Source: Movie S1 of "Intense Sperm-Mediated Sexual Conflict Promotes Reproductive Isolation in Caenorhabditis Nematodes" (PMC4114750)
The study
The authors mate hermaphrodites or females with males of their own or another species, count progeny, follow survival, and image transferred sperm inside the transparent living animals.

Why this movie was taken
To compare sperm from two kinds of male in the same kind of host. Both panels show a C. briggsae hermaphrodite: A, mated with a C. briggsae male; B, mated with a C. nigoni male. Males were soaked before mating in a vital dye (MitoTracker Red CMXRos in the methods), so their sperm fluoresce, shown here as bright grey; gut autofluorescence may also appear. Yellow dashed lines outline spermatheca and uterus; white lines outline the proximal and distal gonad. Pharynx, anterior, dorsal and ventral are labelled. A title card comes first. Images every 10 s, played 10× faster; the printed clock ends at 00:04:00. Time since mating is not given. The caption gives the scale bar as 100 µm, which looks too large for these worms.

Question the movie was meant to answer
Where are the labelled sperm in each hermaphrodite, and do they move during filming?

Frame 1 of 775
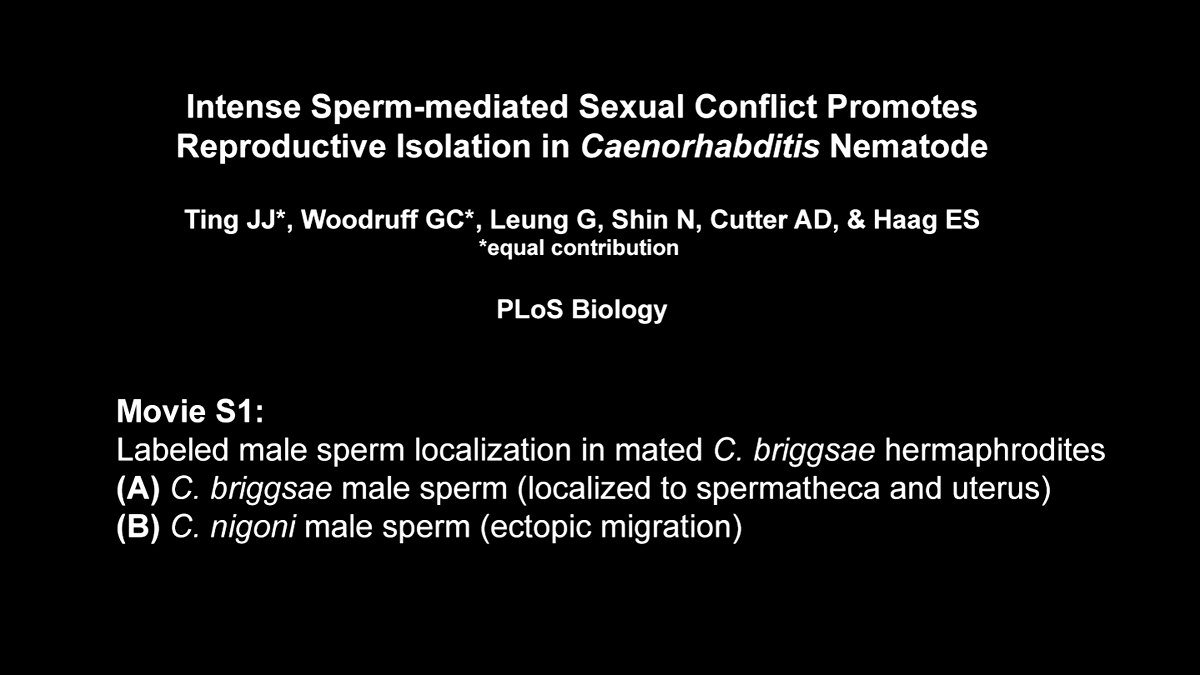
The system is the reproductive tract of a C. briggsae hermaphrodite receiving sperm from a male of its own species or of C. nigoni, a close relative. In Caenorhabditis, each of two gonad arms carries germ cells from a distal tip around a bend to the proximal oocytes, which pass through a spermatheca, where they are fertilised, into a shared uterus opening at the vulva. Males deposit spermatids through the vulva; these activate into amoeboid cells that crawl by turnover of major sperm protein, not actin. From work in C. elegans, prostaglandins derived from oocytes help guide them to the spermatheca, where male sperm usually outcompete the hermaphrodite's own. The spermatheca should therefore be both destination and boundary, since a sperm passing beyond it enters the oocyte-bearing gonad.

The comparison keeps the host species constant and changes the sperm, testing whether foreign sperm respect that boundary. MitoTracker, loaded into males beforehand, marks transferred sperm apart from unlabelled self sperm.

No animal is visible yet, so the tract's state is unknown. The card announces conspecific sperm in spermatheca and uterus and "ectopic migration" by C. nigoni sperm; that is the authors' conclusion, and position alone will not show active crawling.

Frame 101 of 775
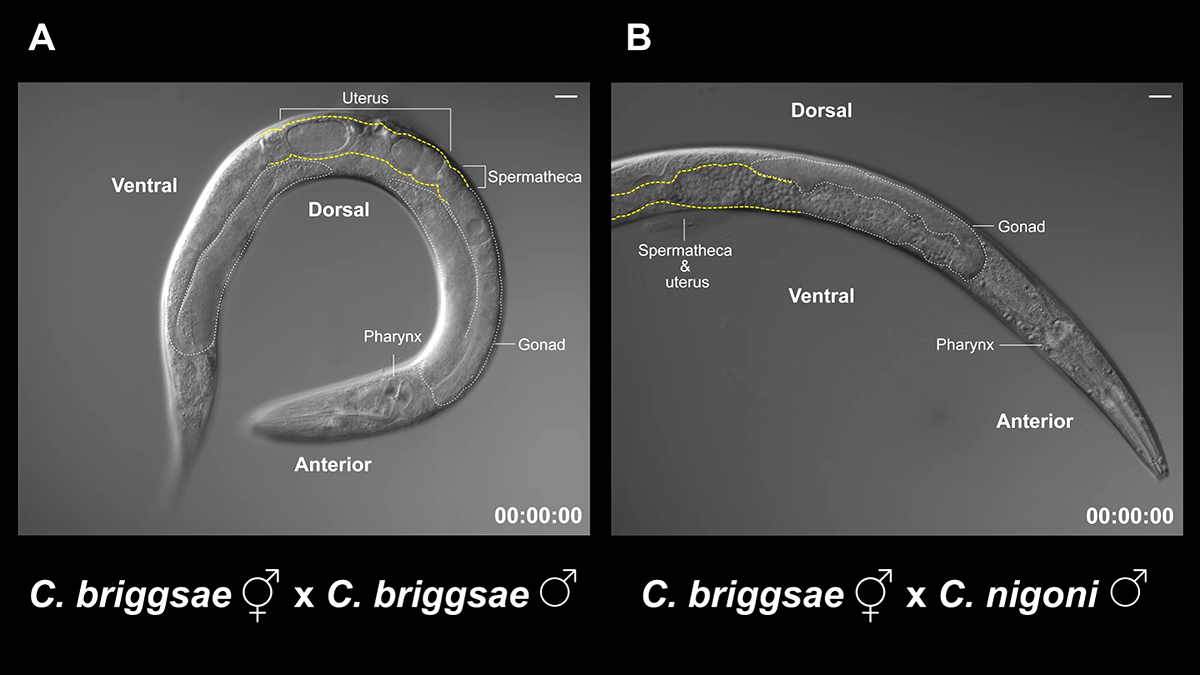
Both hermaphrodites are now visible, and the conspecifically mated one looks reproductively active. In A, the uterus holds large oval embryos between two gonad arms, the one nearest the anterior spermatheca apparently already divided into two cells, and oocytes with clear round nuclei line up in the proximal gonad toward the spermatheca. Ovulation and fertilisation have therefore been working recently, although embryos alone cannot show whether self or male sperm fertilised them.

In B, the outlined spermatheca and uterus are filled with closely packed round bodies about the size of sperm, with no egg-shaped embryo, and similar texture continues into the proximal gonad in place of A's clear file of oocytes. These could be displaced C. nigoni sperm that have disrupted ovulation or the germ line, but self sperm or fragmented oocytes, age or mating history could also explain this in a single animal.

The contrast here is refractive (DIC-like), so it shows anatomy; no MitoTracker signal is evident yet. The clock is at zero, so sperm position and movement remain untested. The key landmark is the border between spermatheca and proximal gonad: labelled sperm beyond it would be ectopic.

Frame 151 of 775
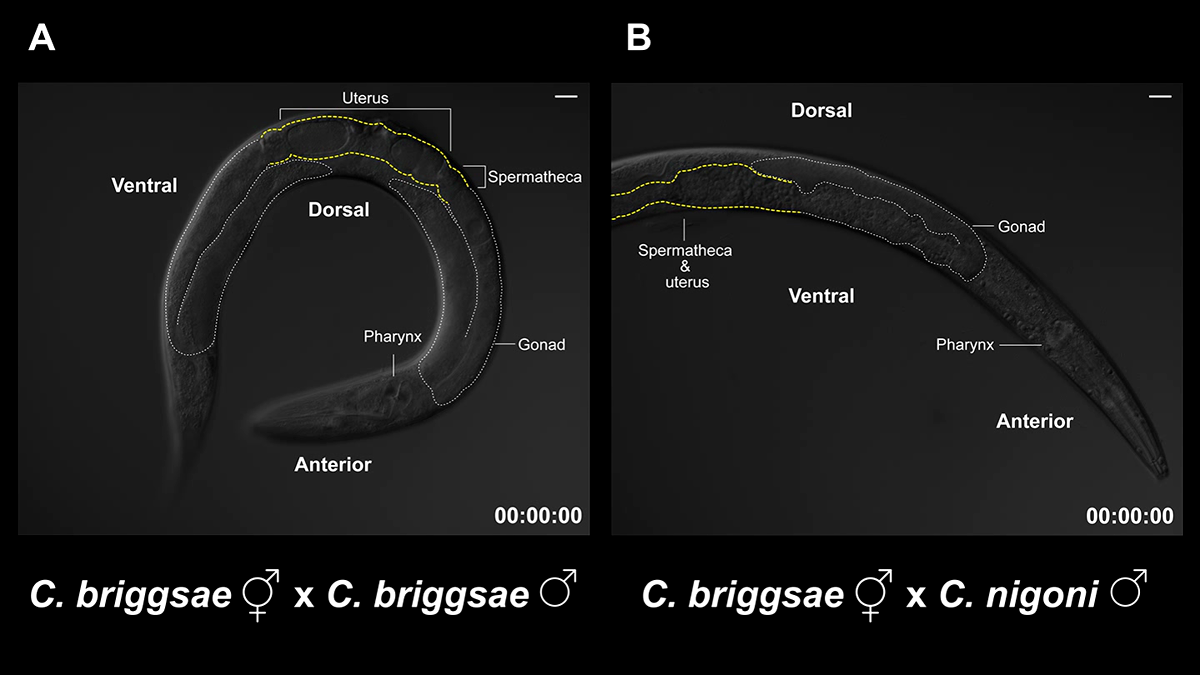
Nothing biological can be read from this interval, because no time has passed: the clock stays at zero, so the unchanged embryos, gonad arms and pharynx are not evidence that the animals are still. The transmitted-light image simply drops in brightness in one step, making room for the fluorescence view. The dimming therefore says nothing about tissue health or loss of sperm label.

No MitoTracker-labelled sperm can be distinguished yet in either animal, so the destination of conspecific and C. nigoni sperm remains open. The retained outlines will serve as the anatomical map. Sperm that respect the host's boundary should lie within the spermatheca and uterus, whereas signal inside the gonad outline of B would place sperm among the germ cells and oocytes. Gut autofluorescence could overlap the gonad in projection, so discrete, sperm-sized spots that move independently of the body would be stronger evidence than diffuse glow.

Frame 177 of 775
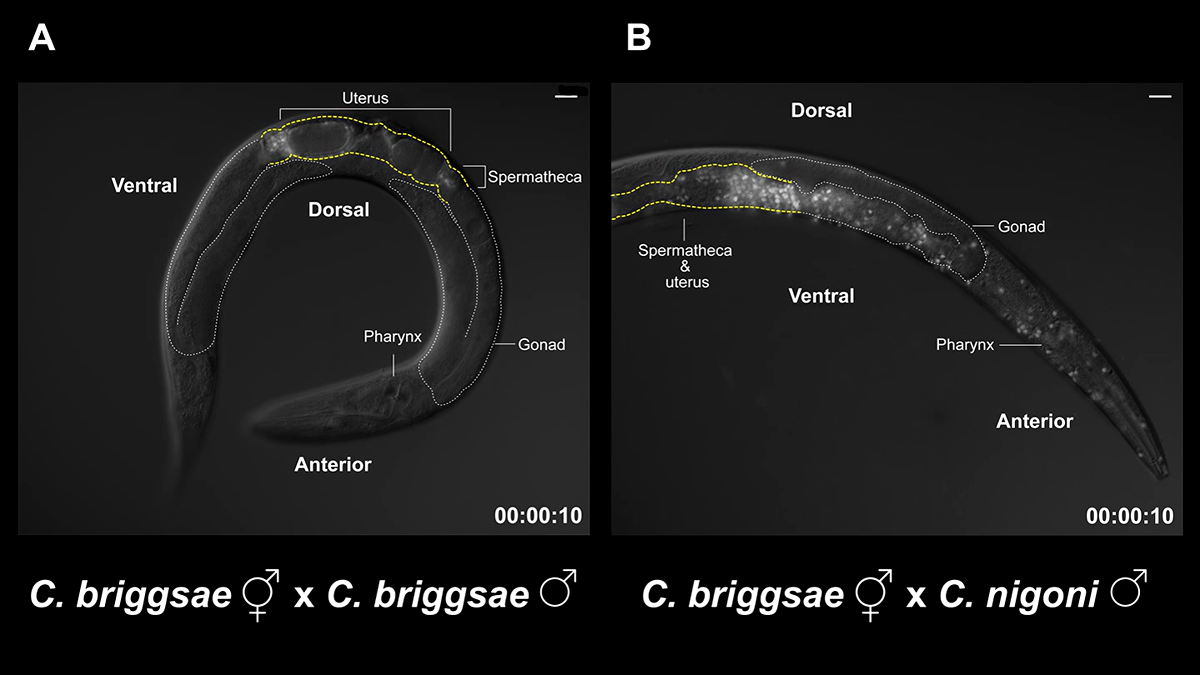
In B, C. nigoni sperm have already crossed the host's boundary. MitoTracker-labelled cells pack the gonad-facing end of the spermatheca and uterus, continue through the proximal gonad where oocytes should mature, and lie as discrete spots around the pharynx and almost to the nose. The distal arm is nearly free of them. The spots around the pharynx lie outside the gonad outline and ahead of the intestine, so gut autofluorescence explains them poorly; sperm have probably broken through the gonad wall into the body cavity, as heterospecific sperm do in other Caenorhabditis crosses [PMC6288822]. The packed round bodies in B are at least partly sperm.

In A, conspecific sperm form clusters at the two ends of the uterus, beside the embryos and at or near the spermathecae, the posterior one larger and brighter. Weaker signal and a few small spots line the surfaces of the eggs between them, so some sperm or released dye probably lies in the uterine lumen. None is evident in the gonad, so they appear to stay within the normal tract.

Signal appeared everywhere at once as fluorescence imaging began, so this shows earlier spread; crawling is still untested.

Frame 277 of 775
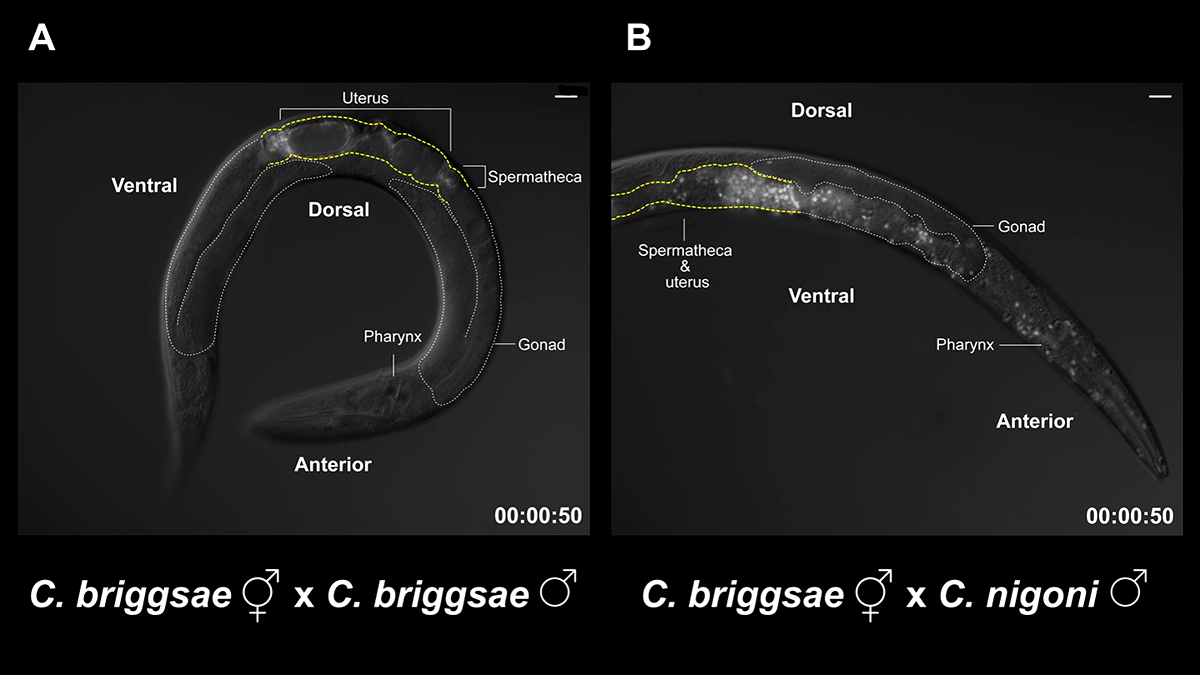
In B, ectopic C. nigoni sperm are crawling as individuals through the host's body, some of them persistently. Over these 40 s one MitoTracker-labelled cell, alone between the gonad bend and the pharynx, advances toward the head in steady steps and covers about 17 µm, several sperm widths. A second, along the ventral margin of the gonad bend, travels about 14 µm the opposite way, back toward the spermatheca. That is roughly 20–25 µm per minute, if an egg is about 50 µm long; C. elegans sperm average 8.6 µm per minute in the uterus [PMC3561059]. Meanwhile sperm just below and just ahead of the pharyngeal bulb scarcely move. Travel in opposite directions past fixed neighbours excludes whole-worm movement and makes one fluid current unlikely; amoeboid crawling driven by major sperm protein is the best explanation. Stillness has to be judged from these stationary sperm, because the anatomical image beneath the fluorescence does not change.

The packed mass at the spermatheca and the cluster near the gonad bend persist, with smaller rearrangements, perhaps because crowding restrains the cells. No sperm is seen crossing the gonad wall here, so the breach remains an inference.

In A, conspecific sperm remain clustered at the ends of the uterus, consistent with retention near the spermathecae.

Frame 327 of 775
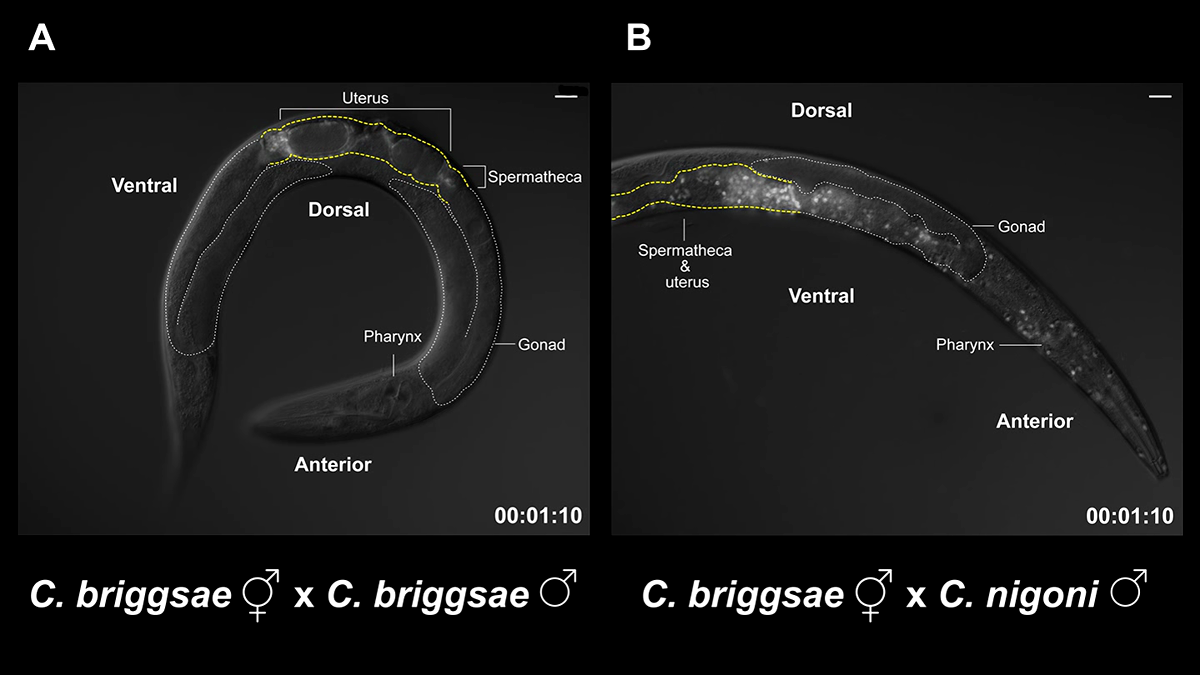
In B, the C. nigoni sperm keep behaving unevenly: a few travel while many hold their places. Over these 20 s the lone MitoTracker-labelled cell between the gonad bend and the pharynx gains about another 7 µm toward the head and reaches the rear of the group behind the pharynx, while the cell on the ventral margin of the gonad bend moves about 8 µm further back along it. One sperm of a pair ahead of the pharyngeal bulb shifts toward the nose as its brighter partner stays put, and cells just below the bulb and just outside the gonad bend hardly move.

These travellers cover more than a sperm width in 20 s, faster than the 8.6 µm per minute average for guided C. elegans sperm in the uterus [PMC3561059], though species, tissue and temperature differ. Stationary cells beside moving ones argue against bulk flow of body fluid; some are probably wedged between tissues, and slight flicker in others may be tilting or focus.

The packed spermathecal mass persists, and no sperm visibly crosses the gonad wall. In A, conspecific sperm show no clear change, consistent with continued retention near the spermathecae.

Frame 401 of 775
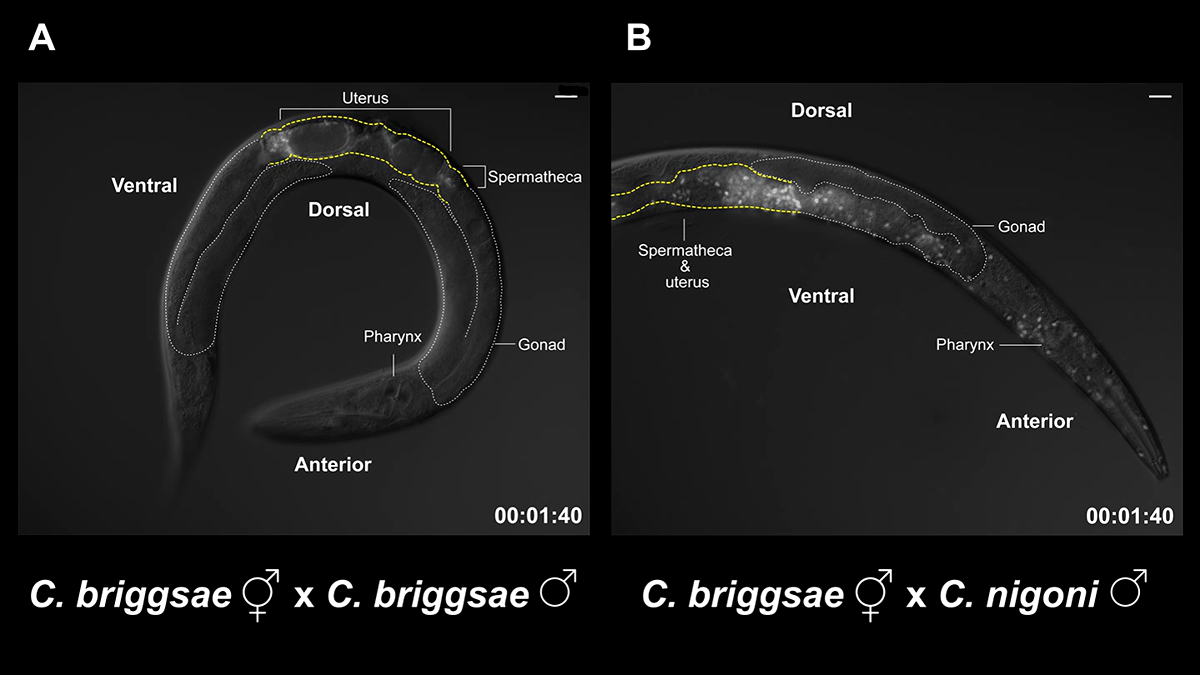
In B, C. nigoni sperm keep moving as separate cells within the host's head, joining and leaving groups. Over 30 s the MitoTracker-labelled group just behind the pharynx rearranges from an arc into a ring-like cluster as the sperm that came from the gonad bend merges with it, then loosens again. Ahead of the pharyngeal bulb, one sperm of the bright pair sets off toward the nose and covers about 11 µm while its partner dims and leaves focus. The cell on the ventral margin of the gonad bend continues about 18 µm further back, again opposite to these. Single sperm just outside the bend and near the nose hardly shift, so they serve as internal reference points: neither body movement nor uniform fluid flow explains the regrouping, and amoeboid crawling is the likely cause.

The cells share no single heading although individuals persist in theirs, as expected if guidance cues made for the uterus are weak or absent here; in C. elegans, sperm without oocyte signals wander [PMC4114837].

Sperm also rearrange inside the gonad near its bend, and one has reached the ventral tip of the gonad outline, but none visibly crosses the wall. In A, conspecific sperm remain at the ends of the uterus.

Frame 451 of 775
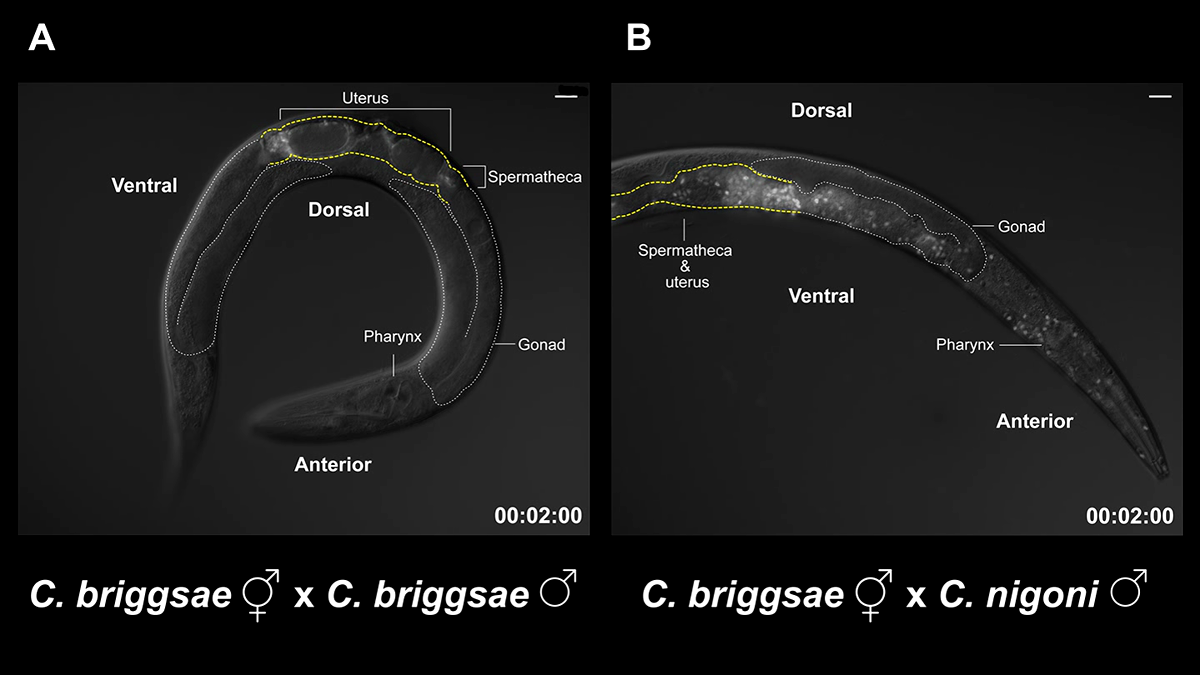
In B, the C. nigoni sperm keep exchanging places, and single cells go on advancing though the population does not. Over these 20 s the MitoTracker-labelled group behind the pharynx opens into a looser, uneven row, so its earlier ring was a passing arrangement rather than a stable aggregate, and one of its cells shifts along the dorsal side toward the pharyngeal bulb. The sperm that left the pair ahead of the bulb moves about 8 µm closer to the nose. Two sperm near the nose and one just outside the gonad bend hold their positions, which again argues against body movement or bulk fluid flow.

At the gonad bend, the sperm at the ventral tip moves about 6 µm inward, across the area of the bend. It does not demonstrate passage through the wall, since in projection it could be inside the gonad or crawling over its surface.

At about 20–25 µm per minute, a sperm could travel from the gonad bend to the pharynx in several minutes, so the sperm in the head need not have left the gonad long ago. In A, conspecific sperm remain at the ends of the uterus, and the labelled rims of the eggs keep their places.

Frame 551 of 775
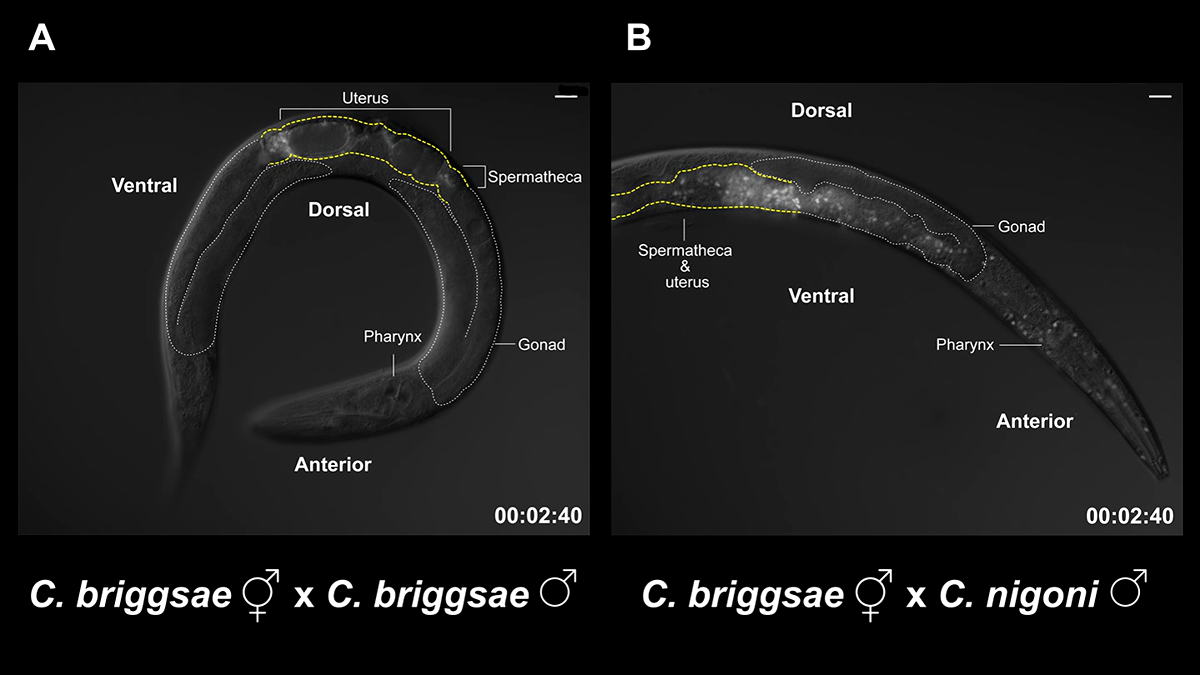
In B, the C. nigoni sperm keep moving individually, and the clearest new sign is at the bend of the host's gonad. There, one MitoTracker-labelled cell travels about 13 µm in 40 s in same-direction steps across the bend to its anterior edge, quickening as it goes, and ends on the gonad outline, while the labelled cell just outside the gonad barely moves. Persistent travel toward a fixed neighbour suits amoeboid crawling better than flicker or body movement. In projection this sperm could be inside the gonad or on its surface; in the companion movie an ectopic C. nigoni sperm crawls around the distal gonad. Behind it, the foremost sperm of the proximal arm creep about 10 µm further into the bend.

Behind the pharynx, the loose row spreads along the ventral side, and one or two cells reach the edge of the pharyngeal bulb, without a shared heading. The packed spermathecal mass persists; its slightly weaker signal is probably dye bleaching, not sperm leaving, since conspecific sperm dim by a similar fraction.

In A, conspecific sperm remain at the ends of the uterus, with only a slight shift within the anterior cluster, so retention near the spermathecae continues.

